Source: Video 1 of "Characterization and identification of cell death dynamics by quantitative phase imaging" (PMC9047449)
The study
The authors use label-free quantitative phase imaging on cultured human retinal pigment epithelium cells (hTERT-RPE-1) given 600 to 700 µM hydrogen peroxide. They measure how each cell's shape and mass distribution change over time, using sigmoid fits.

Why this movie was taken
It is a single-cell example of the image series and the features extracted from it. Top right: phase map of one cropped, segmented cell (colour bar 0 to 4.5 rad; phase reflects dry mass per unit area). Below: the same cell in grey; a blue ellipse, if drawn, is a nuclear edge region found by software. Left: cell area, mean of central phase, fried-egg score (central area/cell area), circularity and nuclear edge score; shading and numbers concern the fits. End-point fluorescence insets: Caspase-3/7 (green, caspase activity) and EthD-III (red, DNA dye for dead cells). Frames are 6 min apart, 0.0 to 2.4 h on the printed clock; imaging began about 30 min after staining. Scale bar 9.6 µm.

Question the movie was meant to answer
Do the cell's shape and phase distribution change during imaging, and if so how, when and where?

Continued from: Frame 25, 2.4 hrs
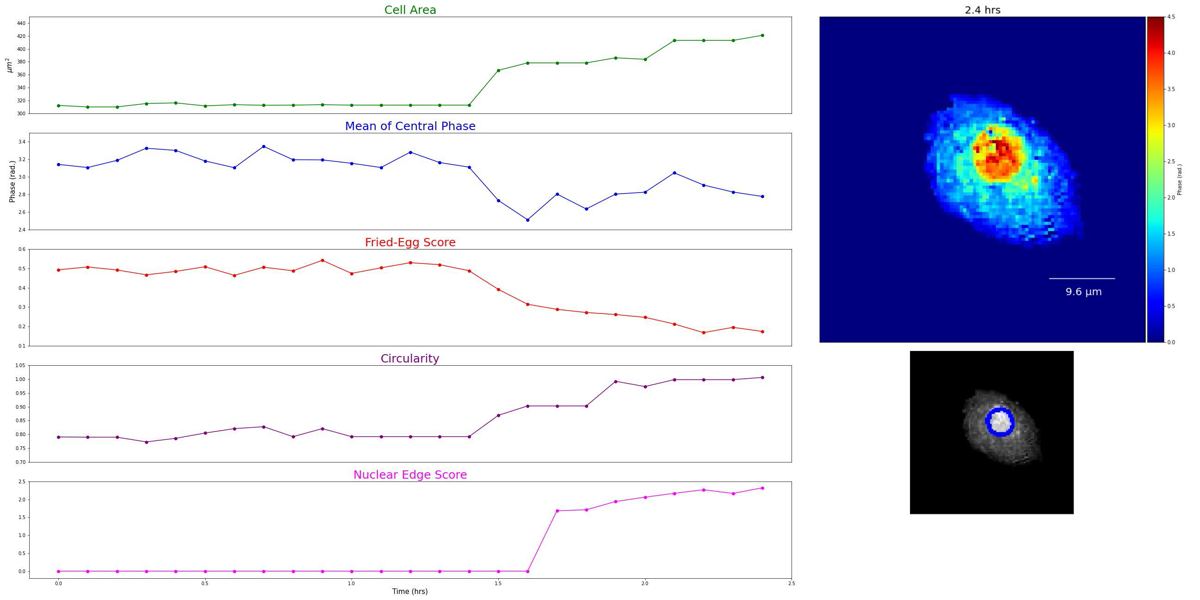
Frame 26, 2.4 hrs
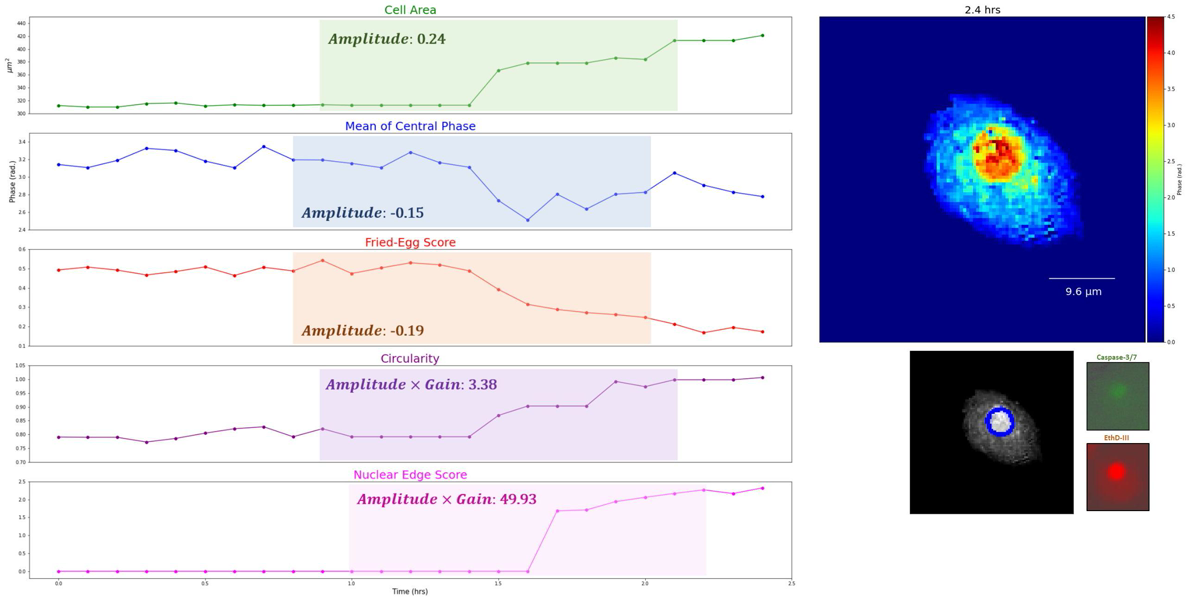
The cell has not changed: no new time point is added, but the end-point dyes now show that its membrane has failed and suggest that executioner caspases had been active. EthD-III, which intact membranes largely exclude, strongly labels a compact round body matching the dense centre. That supports calling the centre the nucleus, with its DNA still concentrated there; the fainter halo may be dye bound to cytoplasmic RNA.

Caspase-3/7 signal is a weak but distinct spot at the same place, where a cleaved caspase-3 substrate labels apoptotic nuclei in other work (PMC6123436). In the study's companion movies, a cell with bright EthD-III has no visible caspase spot, which makes simple bleed-through less likely, though the insets may be scaled differently. That caspase-negative cell lost about two thirds of its summed phase and never gained a nuclear edge; this one kept roughly 80% and condensed its nucleus. The course therefore fits apoptosis ending in membrane failure (secondary necrosis) better than purely lytic death. A mixed death remains possible, because the weak signal is uncalibrated and the dyes do not date either event.

The shaded fit windows centre near 1.4 hours for central phase and fried-egg score, 1.5 for area and circularity, and 1.6 for the nuclear edge. Swelling and mass redistribution thus preceded nuclear unmasking, but one-frame differences cannot establish cause.

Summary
An attached RPE-1 cell keeps its shape through actin, adhesions and an intact, ion-pumping membrane; peroxide damages the machinery that sustains all three. From 0.0 to 1.4 h this cell stayed a spindle with a dense centre: area was near 313 µm², and central phase, fried-egg score and summed phase only fluctuated. Between 1.4 and 1.5 h it bulged sideways, area reaching 367 µm² as central phase fell from about 3.1 to 2.75 rad. Water entry through failing ion control or a leaky membrane probably drove this. Summed phase fell to about 85 to 90% of its plateau by 1.6 h, so some dry mass was probably lost. At 1.7 h a compact centre became distinct; its outline then shrank from about 90 to 45 µm² and rounded, probably nuclear condensation. The footprint spread slowly to about 421 µm² and the last tip blunted, with roughly 80% of summed phase kept. At the end point EthD-III strongly labelled the centre, showing that the membrane had failed and that the centre was probably the nucleus, and a weak Caspase-3/7 spot lay at the same place. The course best fits apoptosis ending in membrane failure, but a mixed death is not excluded.

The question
Yes: this movie clearly shows that shape and phase distribution change. The 0.0, 0.7 and 1.3 h frames show the baseline. Change begins between 1.4 and 1.5 h, when the flanks bulge, the centre thins and area, central phase, fried-egg score and circularity all shift. The nuclear edge score rises from 0 to about 1.7 at 1.7 h. The 2.1 and 2.4 h frames show the resulting fried egg: a small, round, dense centre in a broad, thin skirt, with fried-egg score down from about 0.49 to 0.17 and area up about a third. Most of the redistribution is internal, since whole-cell summed phase falls only by about a fifth. A companion cell with neither dye signal showed no such transition. The mechanism is only partly answered, because the dyes are end-point, the caspase signal is weak, and this is one cell.

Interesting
First, the cell changed within one six-minute step after at least 1.4 h without measurable change. Damage may accumulate silently until ion control or the membrane fails. The abruptness is clear; the threshold is a guess. Faster phase imaging with ATP, calcium and lipid-peroxidation reporters would test it.

Second, two cells with EthD-III signal died differently. This cell, with a caspase spot, kept most of its mass and showed a sharp, shrinking nucleus; a caspase-negative companion lost about two thirds of its summed phase and showed no nuclear edge. Caspase-driven death may condense the nucleus and retain mass, while lytic death empties the cell. The contrast is clear, but with one cell each the link to caspase is tentative. In RPE cells given peroxide, one study found no caspase-3 cleavage and concluded necrosis (PMC3877549), whereas another detected cleaved caspase-3 (PMC6683019). Live caspase and EthD-III imaging with and without a caspase inhibitor would test it.

Third, swelling preceded a distinct nucleus by about 12 minutes. The order is clear at this sampling, but whether the membrane leaked at the swelling or later is unknown. A free cytosolic fluorescent protein, a histone reporter and cell-height measurements would separate spreading, leakage and nuclear condensation.

